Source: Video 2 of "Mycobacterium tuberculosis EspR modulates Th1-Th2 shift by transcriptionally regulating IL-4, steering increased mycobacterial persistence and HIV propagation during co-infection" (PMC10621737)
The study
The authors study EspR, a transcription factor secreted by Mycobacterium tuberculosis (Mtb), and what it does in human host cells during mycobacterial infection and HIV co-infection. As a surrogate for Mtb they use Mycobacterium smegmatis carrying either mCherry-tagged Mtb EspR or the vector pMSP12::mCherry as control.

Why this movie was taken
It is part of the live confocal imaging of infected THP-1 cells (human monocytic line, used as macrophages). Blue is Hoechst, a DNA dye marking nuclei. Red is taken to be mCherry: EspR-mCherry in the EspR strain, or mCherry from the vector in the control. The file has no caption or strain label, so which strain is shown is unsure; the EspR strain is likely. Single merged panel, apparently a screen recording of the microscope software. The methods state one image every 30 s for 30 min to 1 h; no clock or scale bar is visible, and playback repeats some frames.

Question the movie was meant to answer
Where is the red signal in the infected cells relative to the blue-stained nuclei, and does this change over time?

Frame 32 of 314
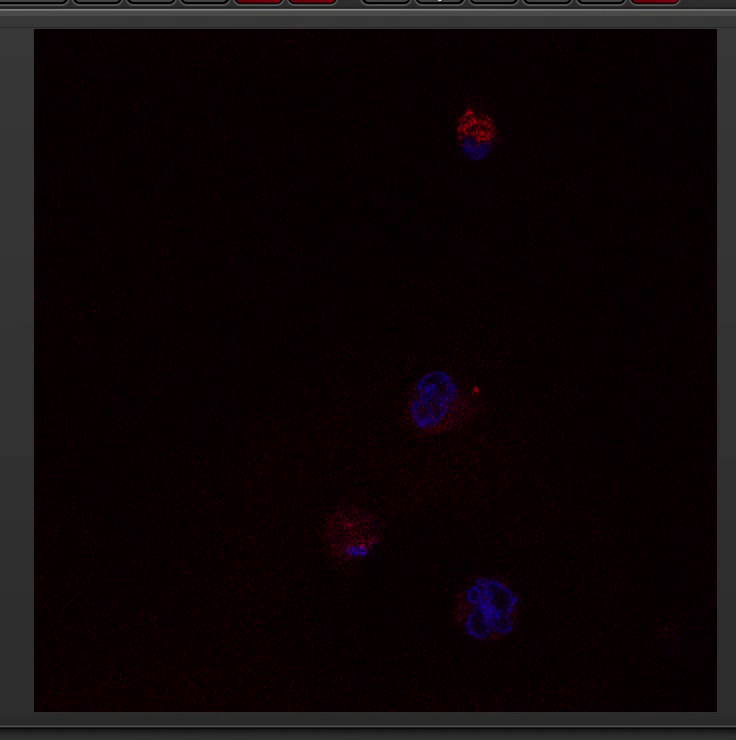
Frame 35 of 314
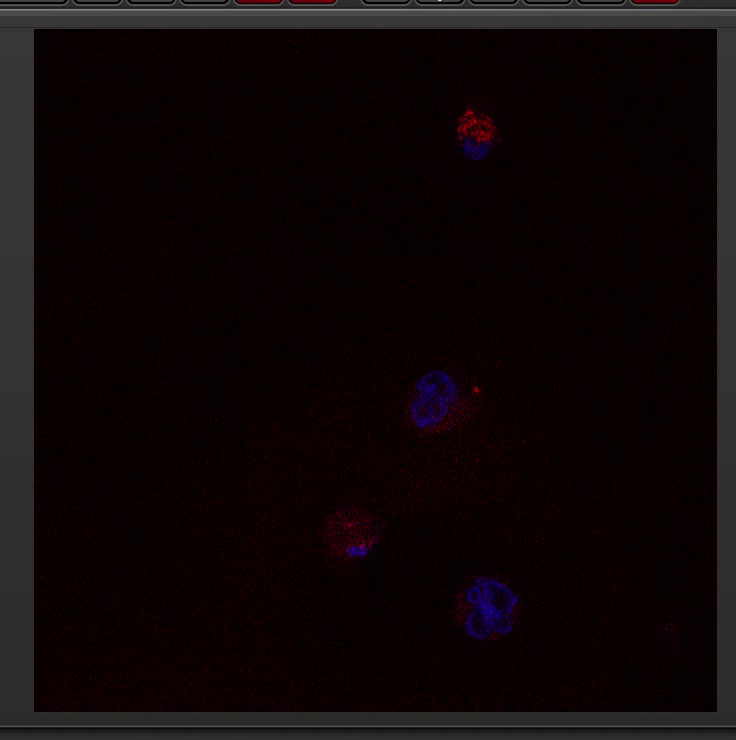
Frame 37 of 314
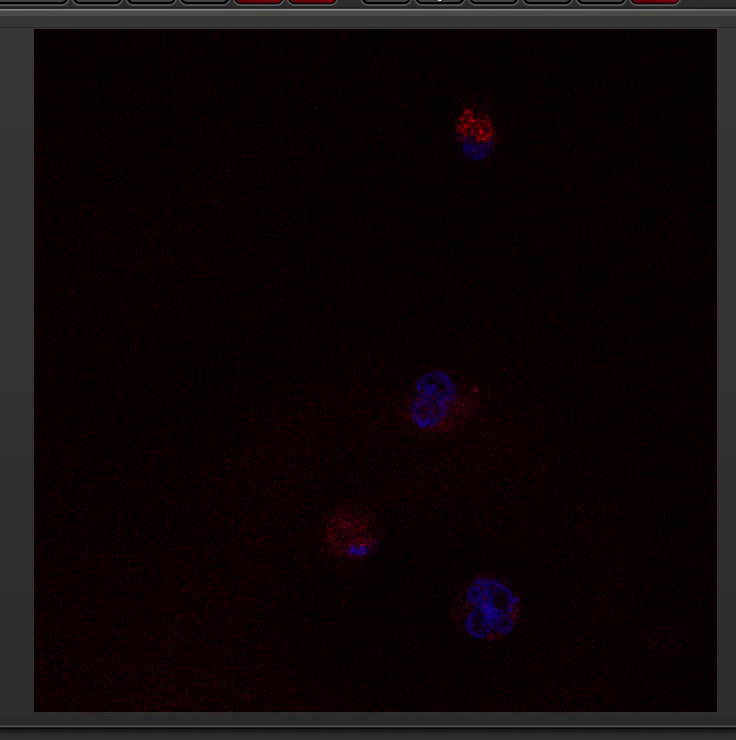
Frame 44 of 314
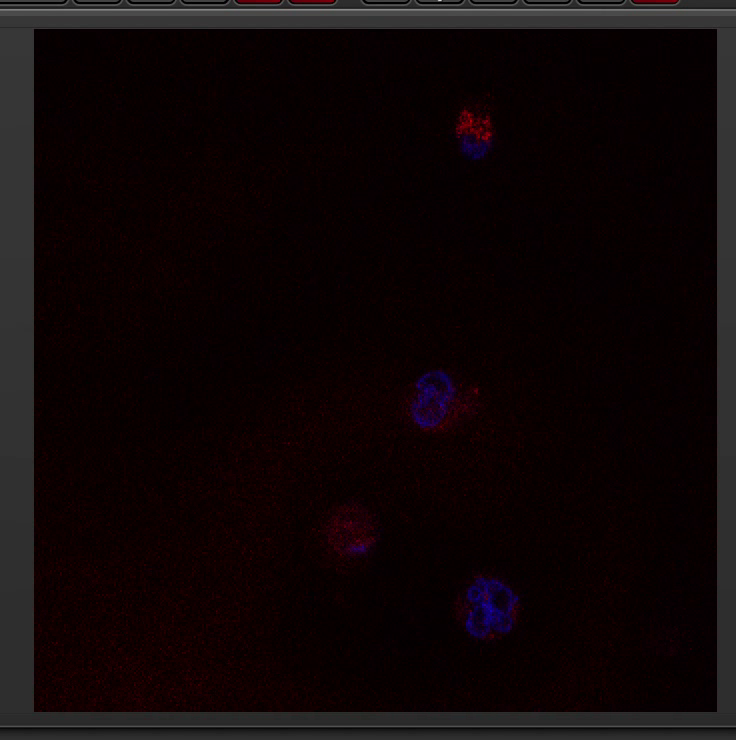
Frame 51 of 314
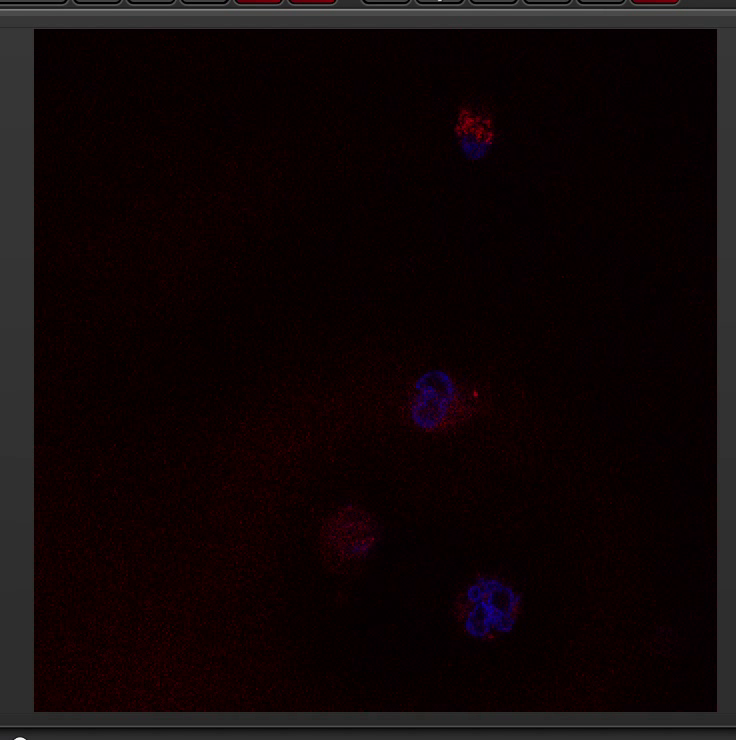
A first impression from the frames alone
MCherry signal over the folded nucleus falls to background while haze persists in the neighbouring cytoplasm. Seen: the nucleus starts as a small two-lobed body with mCherry signal over it about as strong as the haze beside it. Around frames 90 to 96 its outline becomes kidney-shaped and the overlap drops sharply. By about frame 190 the interior matches background, while some haze remains at the lower flank. This is the only clear change in nuclear mCherry overlap in the movie, and it runs opposite to import. Inference: a section moving from the nuclear cap to its middle is simplest, because the rim clears and widens at the same time. A real alternative is a folded nucleus opening and losing a weak pool of protein. The movie's main question depends on which is right, because a still from the early frames could be scored as nuclear mCherry.

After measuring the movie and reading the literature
Nuclear red fades because the focus drifted
In one cell the weak red signal over an indented nucleus fades to nothing, but much of the empty background fades in step with it and the nucleus changes outline as if cut at another depth, so a sliding focus explains it better than bacterial protein leaving the nucleus.

The test that would settle this, a z-stack at each time point, cannot be run on a single-plane movie, so the cause below is inferred. What is seen is one nucleus of one movie over which weak red fades completely, plus partial fading over the other four of four cells.

After local background subtraction, red inside the outline falls from 11.8 grey levels to 5.2 in frames 92-119 and -0.6 after frame 190. At the start it is about three quarters as strong as adjacent cytoplasm, not equal. The cytoplasm also halves and steps down at the same frames, so the haze persists only in part.

The depth explanation fits best. The outline grows by about a quarter and the Hoechst pattern changes from filled to an open ring. Nuclear red follows the blue interior-to-rim ratio (rank correlation 0.94). Even with the time trend removed, it follows four of six cell-free background patches (r 0.71-0.85), which protein leaving one nucleus could not cause. The lower lobed nucleus opens into rings, and blue from a lower-right cell grows.

Several measurements go the other way. In frames 32-91 the blue ratio falls while red does not. Two background patches rise slightly. Only two of four other cells show a red step beyond one SD, and the lower nucleus's blue ratio has none. A tilted field with cells at different heights could do this, but I have not shown it. Bleaching may add to the slow decline: raw red falls over all cells in both movies, though the top cell's box mean is almost flat and bleaching cannot enlarge a nucleus.

In Video_1 raw red over blue fell in five of five cells, strongly in one, yet in one of the five a red patch appeared inside the nuclear outline late. Overlap can thus fade or appear. Neither video has a strain label, so neither is a control.

The source paper concludes that EspR-mCherry enters nuclei, citing Figure 3B and the videos; its live-imaging Methods mention no stack or focus correction. In Figure 3B the one vector example is an open ring and the one EspR example a filled nucleus, resembling the two depths here. This is a caution, not a disproof. Focus drift is well known in time-lapse; another mycobacterial nuclear protein was tested by fractionating infected cells.

Verdict: most likely a focus artefact, about 90%. It is useful only as a warning against scoring nuclear signal from one plane.

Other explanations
(a) Folded nucleus opens and really loses weak mCherry, about 3%. For: outline change, and net red and outline stepping together. Against: cell-free background steps too, and cytoplasm loses rather than gains red. Enclosed red per volume is untested.
(b) Photobleaching as main cause, about 5%. For: top cell's above-threshold red fell from 39,277 to 21,131; raw red over blue fell in 5 of 5 cells here and 5 of 5 in Video_1. Against: mean red in the top cell's whole box barely changed (13.98 to 13.56), and it had no drop at 92-96; bleaching would not enlarge the nucleus or raise rim blue. It may add to the slow decline.
(c) Focus-dependent out-of-focus glow over the nucleus: a contributor within the focus explanation, since background covaries; not separable from cytoplasm in the section, though 11.8 levels remain after local subtraction.
(d) Blue-to-red bleed: too small.
(e) Display rescaling, under 1%: lower-left background halves while right and upper-right rise slightly.

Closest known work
Nearest opened: PMC5943362, which says thermal drift, uneven slides and 3D cell motion mean no single focal plane suits a whole time-lapse. Same proposed cause; differs in being bright-field yeast with no nuclear overlap. What is left as new is only this instance.
PMC10621737 (opened): the source; claims nuclear localization and, in the passages read, does not report loss or depth dependence.
PMC12999176 (opened): MmpE, another mycobacterial nuclear protein, supported by fractionation of infected THP-1 and z-stack imaging in HEK293T.
PMC3315491 (opened): found EspR in Mtb filtrate only with lysis marker GroEL2; bears on the premise, not this movie.
PMC12687784, PMC13038263, PMC5557760 (not opened): other mycobacterial nuclear effectors.
Searches for focus-dependent false nuclear overlap found no matching case.

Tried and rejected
First nuclear mask was cropped and left the late ring unfilled (empty cores); discarded and redone. First Video_1 measurement crashed and was redone. My earlier draft said that the fading does not repeat in Video_1; measuring all 5 cells showed partial fading, strong in 1, so that was withdrawn. A claim that the whole field changes was narrowed: 4 of 6 background patches fall and 2 rise. Top-cell bleaching depends on the measure: thresholded red halves but box mean is nearly flat. Blue in the top and mid-left cells falls slowly (4.11 to 3.33; 2.66 to 1.33); compatible with different heights but not diagnostic.

